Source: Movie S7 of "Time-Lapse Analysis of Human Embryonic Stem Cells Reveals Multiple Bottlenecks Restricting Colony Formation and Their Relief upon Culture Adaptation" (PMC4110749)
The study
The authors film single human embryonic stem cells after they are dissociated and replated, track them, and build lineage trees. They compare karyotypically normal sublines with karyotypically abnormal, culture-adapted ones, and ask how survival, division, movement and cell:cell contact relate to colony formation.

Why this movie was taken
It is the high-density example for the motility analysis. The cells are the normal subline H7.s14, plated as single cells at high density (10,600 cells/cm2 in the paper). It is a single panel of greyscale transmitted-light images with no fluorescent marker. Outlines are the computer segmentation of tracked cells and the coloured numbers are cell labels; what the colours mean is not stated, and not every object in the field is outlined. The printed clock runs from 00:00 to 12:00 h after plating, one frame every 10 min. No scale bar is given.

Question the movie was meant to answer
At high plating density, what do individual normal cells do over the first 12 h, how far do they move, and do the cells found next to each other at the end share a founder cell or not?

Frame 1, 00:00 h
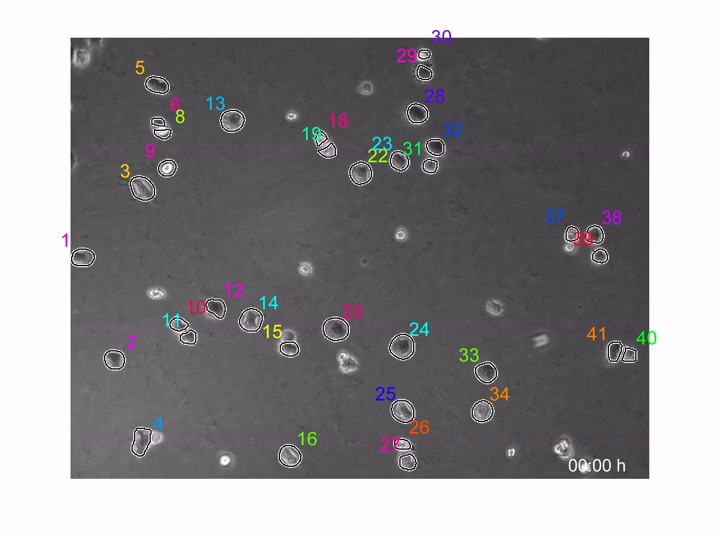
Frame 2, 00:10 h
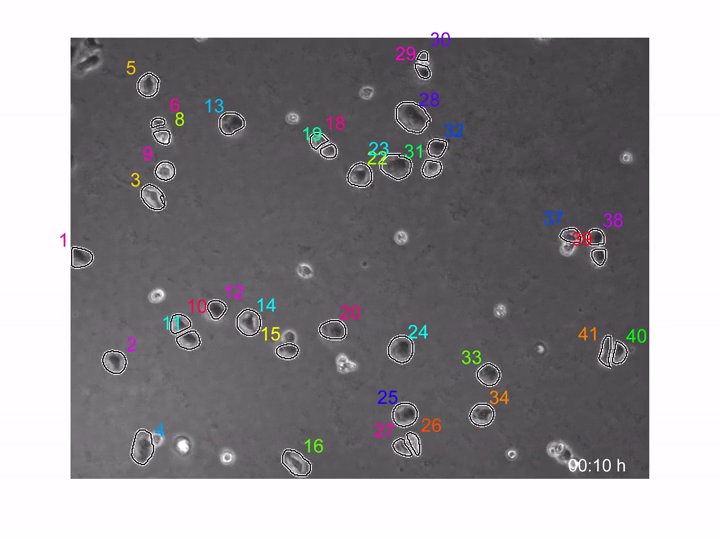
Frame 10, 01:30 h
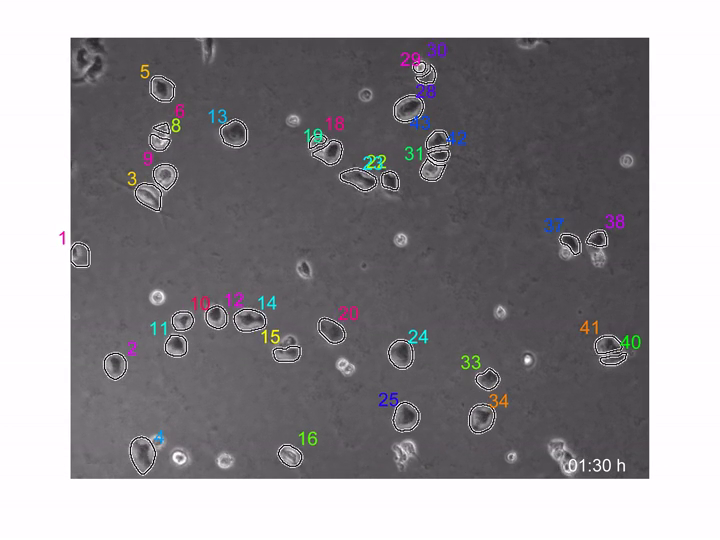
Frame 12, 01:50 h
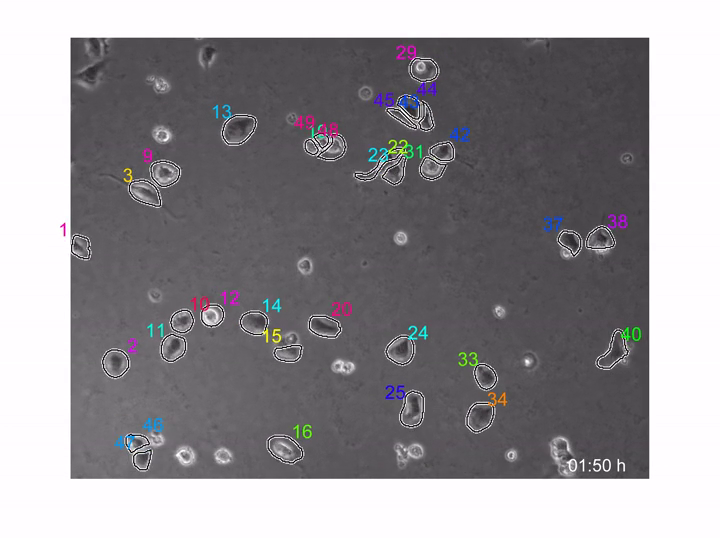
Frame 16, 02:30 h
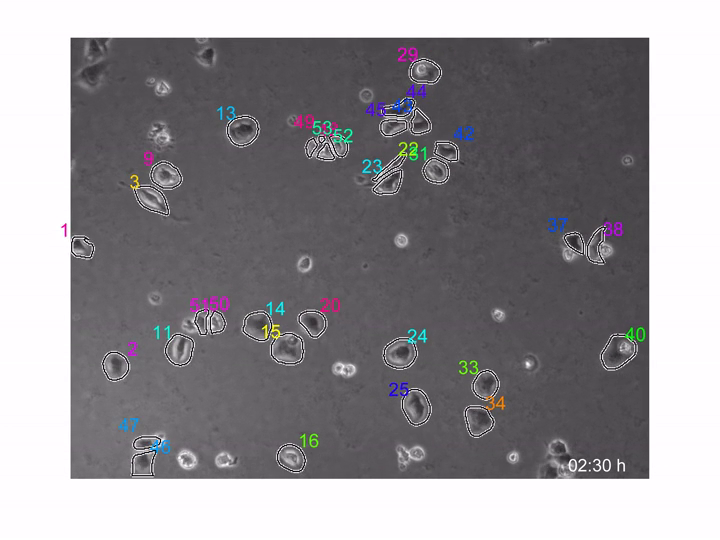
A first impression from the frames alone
Founders touching at plating share fate and division timing, so they may be undissociated sisters. 18 and 19 touch at the start and are split by the tracker about 30 min apart (01:50 and 02:20 h). 37 and 38 lie in one cluster and divide about 70 min apart (03:50 and 05:00 h). Touching pairs 26/27 and 6/8 are each lost together. Sister cells are known to be correlated in cycle time and fate. If these pairs are residual sisters, groups such as 56/57/62/63, scored as mixed because they come from two founders, could be clonal, and the movie's answer about shared origin would change. Counter-examples exist: 10/11, 22/23 and 40/41 have different fates.

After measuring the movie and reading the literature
Touching cells at plating: no proof of sisterhood
A few stem cells that touch at the start of filming share a fate, but across the touching pairs (4 of 8) the match is near chance and the amount of touching fits cells landing next to each other, so this one film gives no good evidence that they are leftover sister cells.

Human embryonic stem cells were trypsinised, sorted and replated, and the paper judges whether colonies are clonal by treating each plated cell as an independent founder. If touching founders were sisters that never came apart, some colonies called mixed would be clonal. The decisive test, a lineage marker, cannot be run on this movie.

The listed events are mostly there. Cells 18 and 19 split 30 minutes apart, 37 and 38 70 minutes apart, and outlines 26/27 and 6/8 disappear together. But 18's split shows no rounding, the joint losses may be the tracker dropping one merged object, and 37/38 is a borderline contact: 38 is equally close to 39, which is soon lost.

Eight outlined pairs touch or nearly touch at time zero. Four share a broad fate, one of them with losses six hours apart; four do not. Shuffled fates give about three of eight (p=0.31), or 3.7 if only touching cells are shuffled (p=0.59). Timing is mixed. Three of eight pairs have the same event within 30 minutes (p=0.006) and, with 37/38 counted, four of nine within 70 minutes (p=0.007). Two of those matches are the joint outline losses; without them, and with 37/38 not counted, one of six remains (p=0.24). A test with no window gives p=0.42.

Chance contact explains much of the touching. Scattering all 53 visible objects at random gives 8.3 close pairs; 12 are seen (p=0.13), although outlined cells alone show an excess (9 against 3.8, p=0.016). Poor dissociation should leave a similar doublet share at any density, but contact at time zero is about 32% at high and 6% at low density (Figs 7F, 7B), with no fixed share needed. In movies S1 and S3, none of three starting contact pairs is close in timing, though both S3 pairs share broad fate.

The best reading is chance settling plus selective listing. Residual sisters in a pair or two remain possible: no doublet gate appears in the Methods passages, and mouse embryonic stem cell sisters can stay bridged. I had no positive control, and eight pairs in one field give little power.

The paper notes that cells such as 10 and 11 touch from plating (Fig S5B legend), and PMC6814789 models chance pairs in seeded human cells. Kinship of time-zero contacts is left open; mixing barcoded lines before dissociation would settle it.

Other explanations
1. A minority of pairs are residual sisters (18/19 the best candidate). For: adjoining splits 30 min apart; short-window p values; excess of close outlined pairs. Against: two divider pairs this close arise in 7-15% of random draws, 18's split lacks rounding, density scaling leaves little room. About 15%.
2. Most touching pairs are sisters (the reader's reading). Against: 4 of 8 pairs differ in fate; 0 of 3 pairs in S1/S3 close in time; density scaling. About 3%.
3. Contact couples fate without kinship. For: 6/8 and 26/27 lost together. Against: 32, 38 and 40 divide while the partner is lost; the paper's contact effect is on chance and timing of division, not pair synchrony (Fig 6F,G). About 7%.
Separately, for the two joint losses only: a tracker drop of one merged object, about 60%; it says nothing about 18/19 or 37/38.

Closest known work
Nearest: PMC6814789 (passages opened): hESC seeding modelled as random Poisson scatter; singles, pairs and triples depend on density and must be included to judge clonality. Same idea of chance pairs; differs in using 150 um neighbourhoods, not touching cells.
PMC4110749 (source, opened): reports time-zero contacts in this movie and their frequency; kinship not tested.
PMC5428844 (passages opened): tracks hESC pairs formed by division on film.
PMC7594744 (passages opened): mouse ES sisters stay bridged and exit pluripotency together; makes residual sisters plausible, other species and fate.
PMC4585647 (passages opened): hPSC colonies arise clonally or by aggregation.
PMC5833898: search listing only.
Left as new: only the pair-by-pair check on this movie, which finds no reliable effect.

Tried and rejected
- Several time windows, within touching cells only, without the joint drops, and with 37/38 added or swapped: the answer depends on window and pair choice, all listed in the details.
- Near but not touching pairs: 3 of 15 share fate against 5.4 expected, so no spatial clustering of fate.
- Duplicate frames: frame differences 3.4-7.4, none near zero.
- Automatic outline segmentation of frame 1 failed; positions were read by eye, a few px error.
- Not available: a positive control. Known sisters followed to their own next division are not seen within 12 h, so I cannot show that these tests would detect real sisters.

